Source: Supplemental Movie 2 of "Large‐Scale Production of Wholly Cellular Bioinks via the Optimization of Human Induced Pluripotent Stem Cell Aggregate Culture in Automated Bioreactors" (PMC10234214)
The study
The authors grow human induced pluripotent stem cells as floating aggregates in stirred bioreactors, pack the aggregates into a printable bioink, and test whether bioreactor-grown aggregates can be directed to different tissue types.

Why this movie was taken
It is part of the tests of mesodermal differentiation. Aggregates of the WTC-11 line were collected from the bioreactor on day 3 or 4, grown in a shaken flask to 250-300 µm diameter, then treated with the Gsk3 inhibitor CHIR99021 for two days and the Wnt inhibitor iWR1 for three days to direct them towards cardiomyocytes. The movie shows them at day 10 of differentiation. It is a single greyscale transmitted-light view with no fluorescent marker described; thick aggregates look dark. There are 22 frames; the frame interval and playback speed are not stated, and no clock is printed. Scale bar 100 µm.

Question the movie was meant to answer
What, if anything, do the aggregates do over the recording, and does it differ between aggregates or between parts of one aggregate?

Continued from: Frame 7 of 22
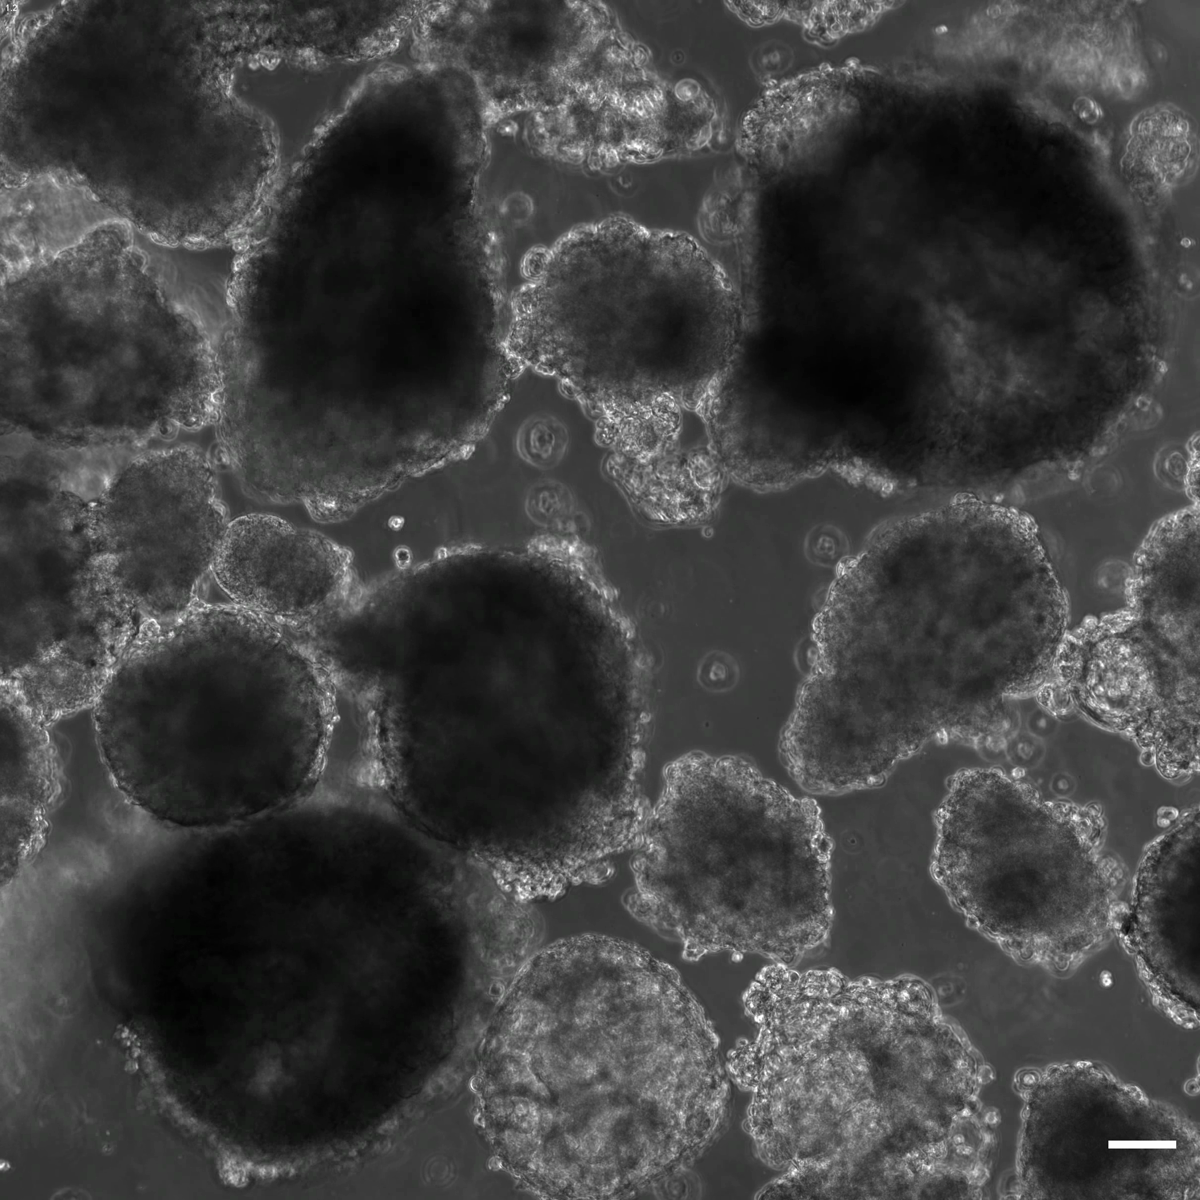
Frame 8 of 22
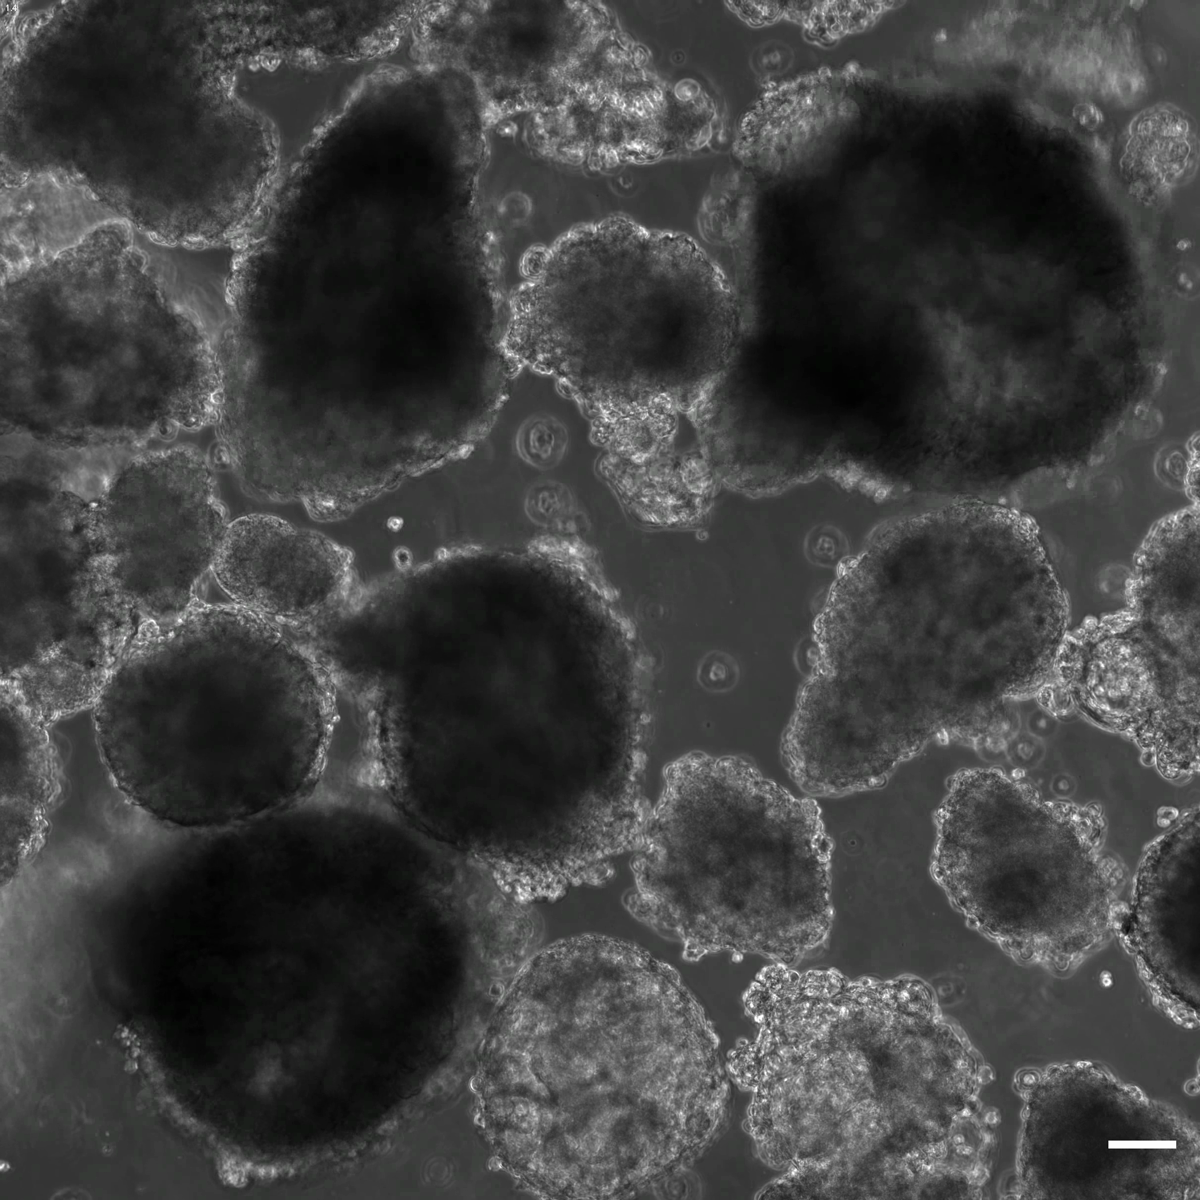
The largest aggregate has moved a second time, the strongest evidence so far for a rhythm. Its left flank pushes outward, its interior shading rearranges, and its small upper-left shoulder and the pale hanging clump shift the same way by about 10-15 µm, repeating frame 3. A loose cell below the clump follows over a shorter distance, probably carried passively. Such recurrence fits a renewed wave of calcium release and sarcomere shortening, although whether the flank itself shortens or is displaced by tissue contracting elsewhere remains unclear.

The repeat comes five frames after the first, about 1 s if the counter is in seconds. The elongated aggregate's two outward movements (frames 2 and 7) have similar spacing, each preceding the largest aggregate by about one frame. A small aggregate touches both, so delayed coupling is possible, but similar independent rates would look the same.

The left-hand cluster stays near its relaxed position with no second twitch, suggesting a slower or separate pacemaker.

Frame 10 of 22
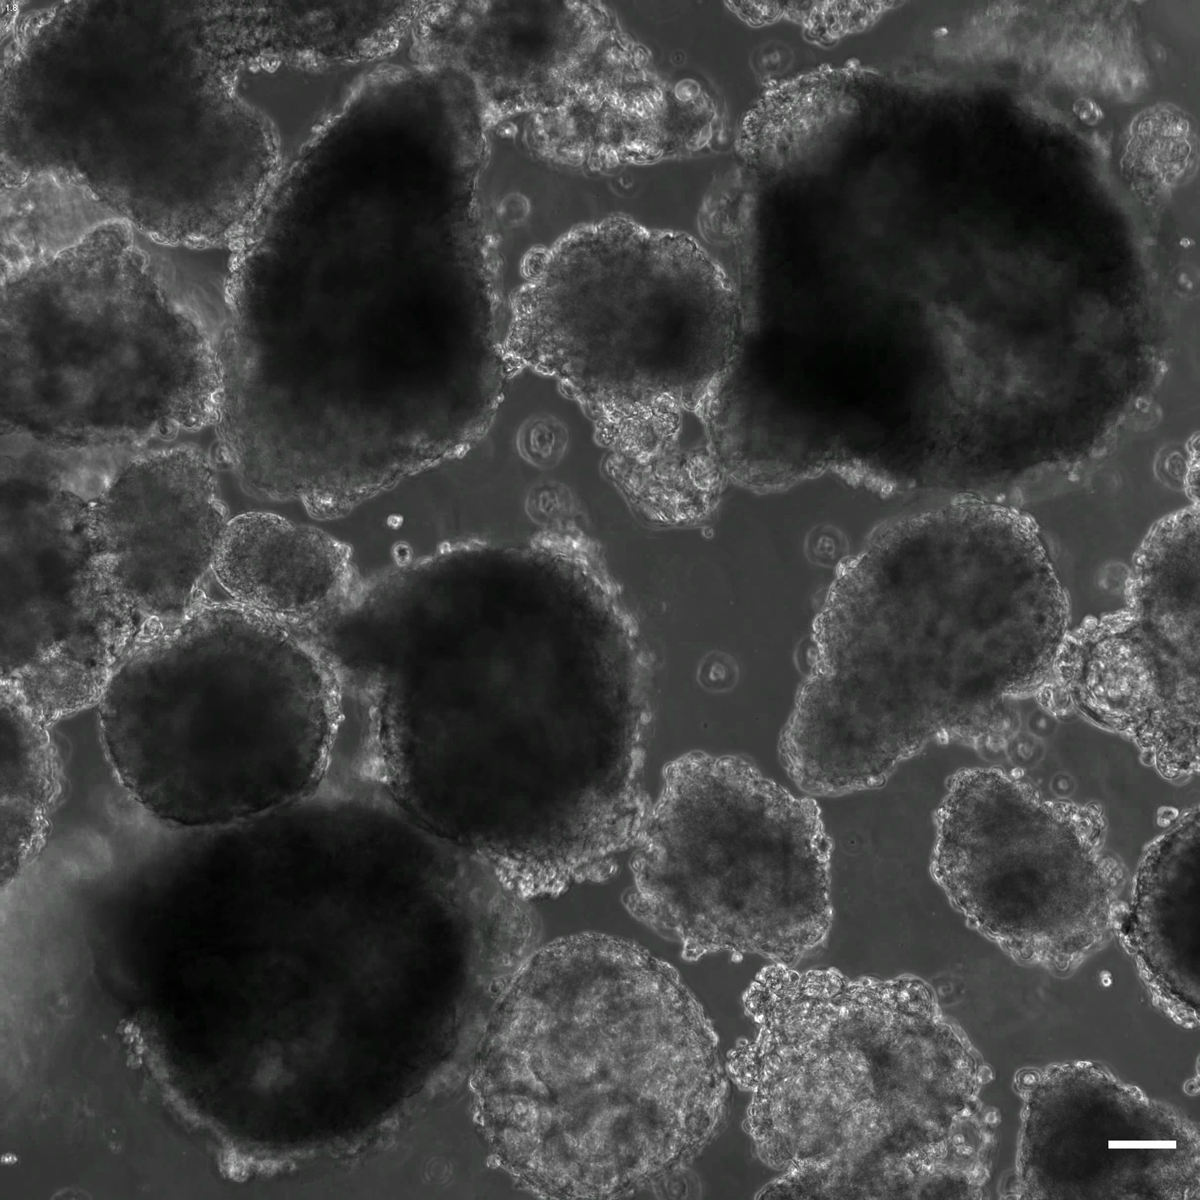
The left-hand cluster shows a second round of movement that splits into two separate contractions. In frame 9 the central aggregate twists, its right margin dipping by about 6 µm while the round aggregate is drawn a few micrometres toward it; the lower-left aggregate's bottom edge stays still. Only in frame 10 does the lower-left aggregate contract, its bottom edge rising by about 10 µm and lifting the central aggregate's upper border by about 8 µm. In frame 3 these two movements began together; now they are one frame apart. Their intervals are six frames (1.2 s if the counter is in seconds) for the central-round pair and seven (1.4 s) for the lower-left aggregate. Two pacemakers in one touching cluster probably explain this: the aggregates pull on one another without sharing excitation, although each estimate rests on one interval.

Meanwhile the upper aggregates return. The elongated aggregate's lower edge is back at rest by frame 9, while the largest aggregate and its pale clump hold their displaced position through frame 9 and recoil by frame 10. The bean-shaped aggregate's lobe shifts a third time in frame 10, by about 2 µm. The translucent round aggregate moves about 2 µm with the lower-left contraction, probably passively, and the cobbled one is still.

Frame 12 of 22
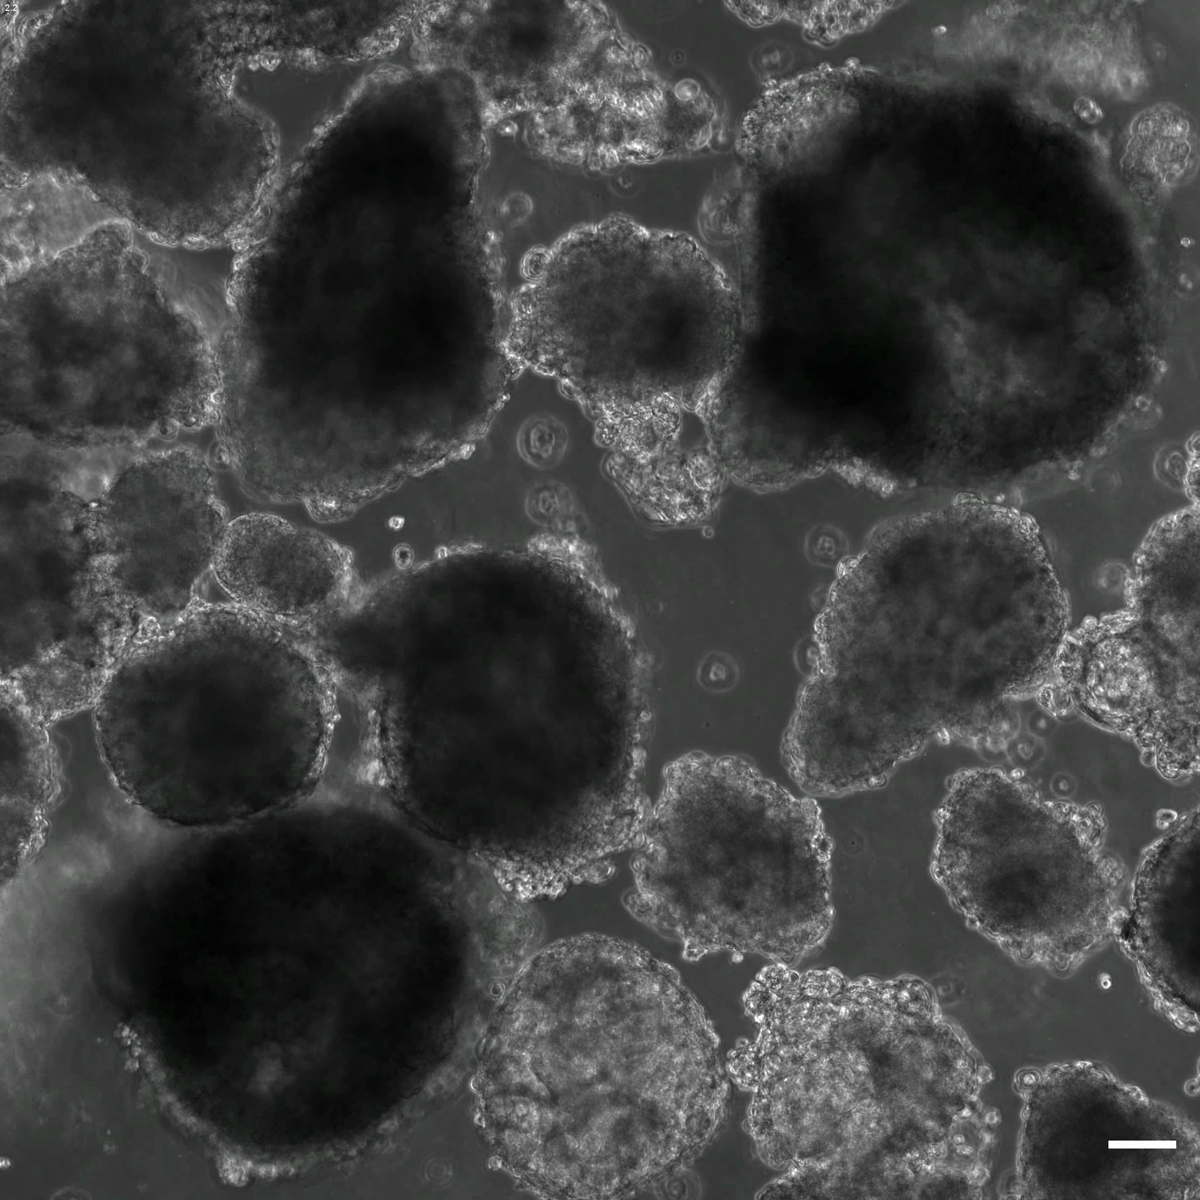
The elongated aggregate beats a third time, its lower edge fully out by about 6 µm in frame 11 and still held there in frame 12. That is four frames after its frame 7 beat, against five before it, so its rhythm is pacemaker-like at slightly faster than one per second if the counter is in seconds. The largest aggregate stays quiet through both frames, so it no longer follows within one frame.

The lower-left aggregate holds its contraction in frame 11 and releases it by frame 12, its bottom edge dropping by about 8 µm. The central aggregate's upper border and the round aggregate's edge settle with it, and the loose cells above sink slightly. Calcium clearance and elastic recoil probably drive this, and the two-frame hold matches the first contraction.

The dark aggregate at the far edge of the view now moves too. It had rested in one position since about frame 4, and it slides about 6 µm back to where it sat in frames 1 and 2, dragging its small pale contact. If the long-held position is rest, this is a second beat of a much slower pacemaker. Most other pale aggregates show no independent beat.

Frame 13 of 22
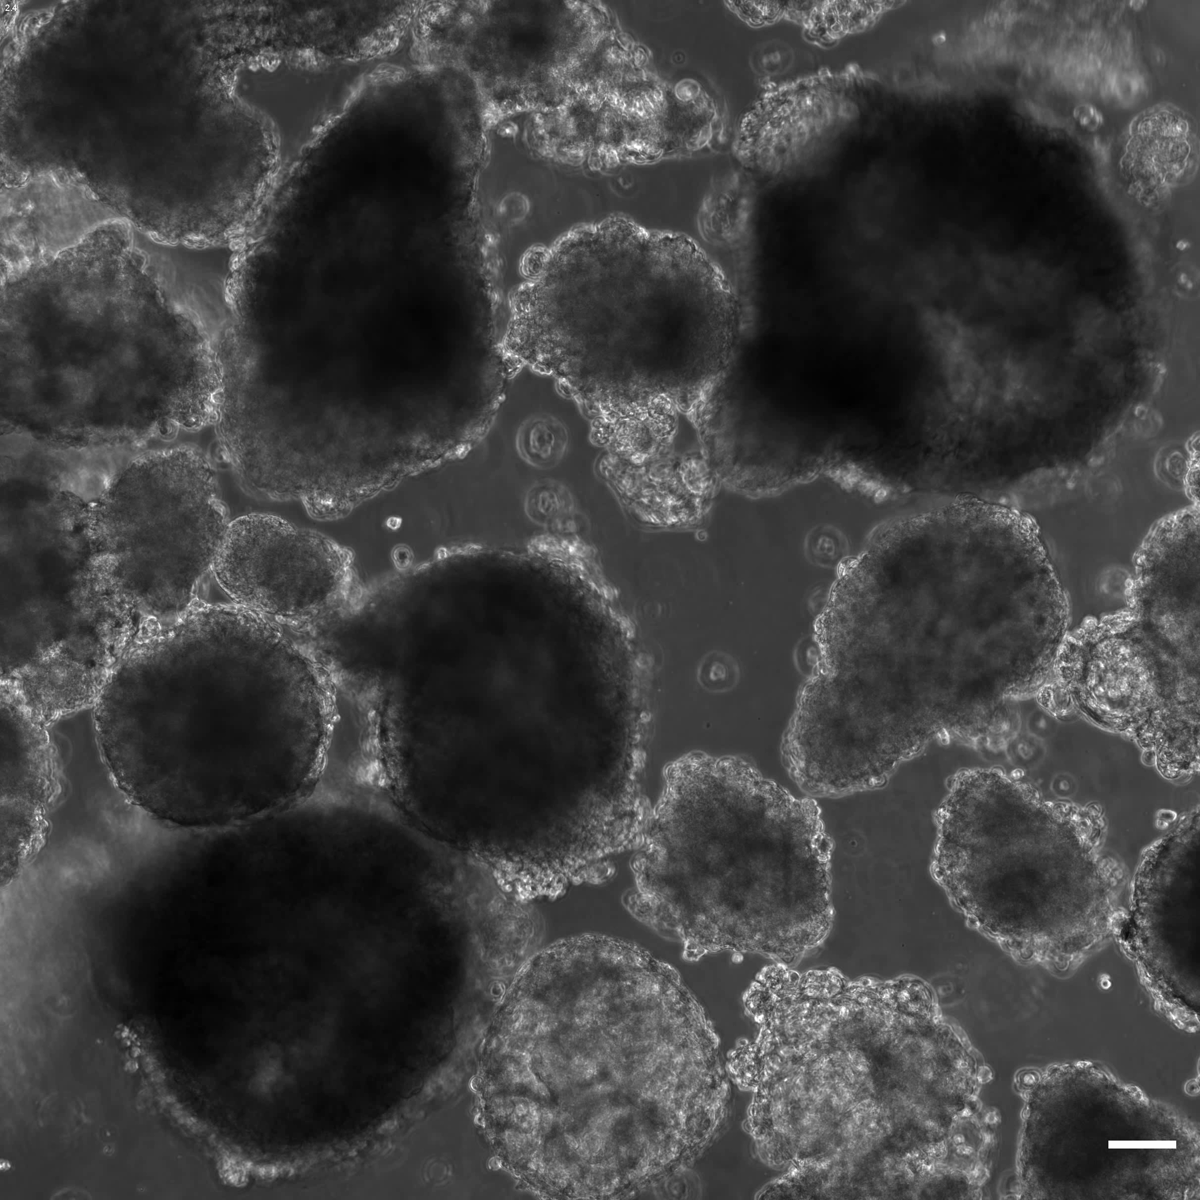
The largest aggregate fires its third beat. Its left flank pushes outward by roughly 15 µm, the pale clump swings about 12 µm the same way and the upper-left shoulder shifts about 7 µm. This repeats frames 3 and 8 at equal five-frame spacing, so its rhythm of about one beat per second (if the counter is in seconds) now rests on two matching intervals.

The elongated aggregate is meanwhile already back at rest. It was fully displaced in frame 11, so it now leads the largest by two frames, where in the first two cycles it led by one. A lag that grows is what two independent pacemakers of slightly different rate would give, and it argues against excitation being relayed through the small aggregate that touches both.

The left-hand cluster is at rest, while the dark aggregate at the far edge of the view is still displaced by about 7 µm. The translucent aggregates toward the bottom show no beat, so contractility still differs sharply between neighbours.

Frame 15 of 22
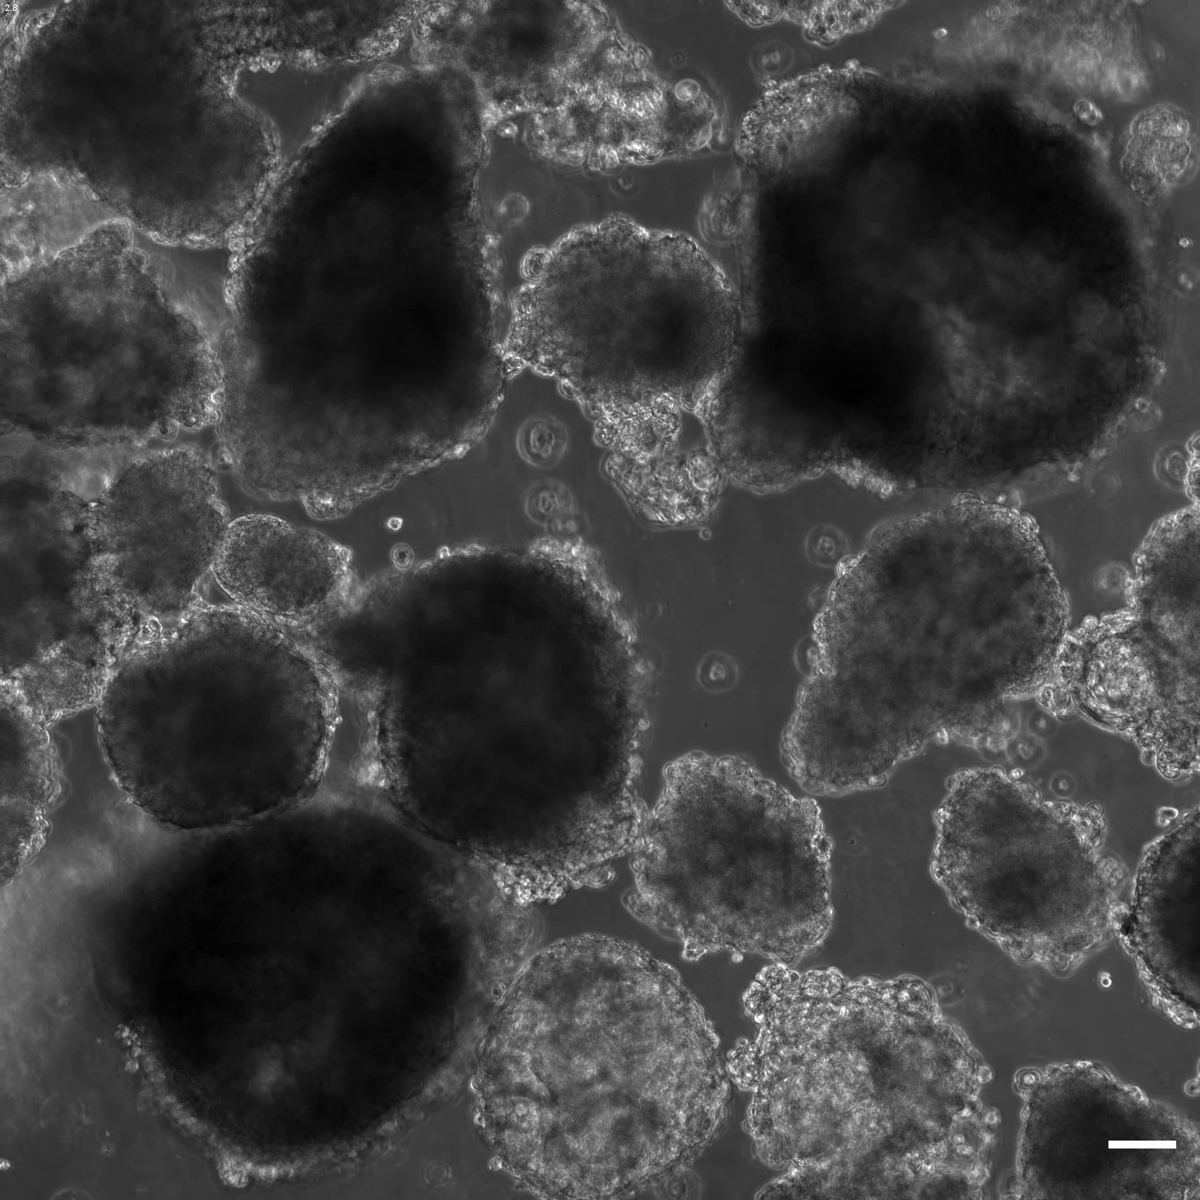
The largest aggregate holds its third contraction through frame 14, then relaxes by frame 15. Its left flank recoils by about 13 µm and the pale clump by about 9 µm. The previous two beats also lasted two frames before returning, so the shape of the cycle as well as its rate is being reproduced. The hold probably reflects calcium still bound to the myofilaments, with return beginning as SERCA and the sodium-calcium exchanger clear it. The smaller middle aggregate follows by only a few micrometres, supporting mechanical linkage.

The central-round pair beats for a third time in frame 14. The central aggregate's right margin dips by about 6-7 µm and the round aggregate is drawn about 4 µm toward it, five frames after frame 9. The lower-left aggregate stays still throughout, so this contraction arises within the pair, and the two pacemakers of the cluster are now clearly out of step.

The bean-shaped aggregate's lobe shifts a fourth time in frame 14, by about 3 µm. The dark aggregate at the far edge of the view slides back to its long-held position. Its excursion was brief, which makes it the likely contraction, about 11 frames (2.2 s) after the one visible at the start. The bottom aggregates show no clear beat.

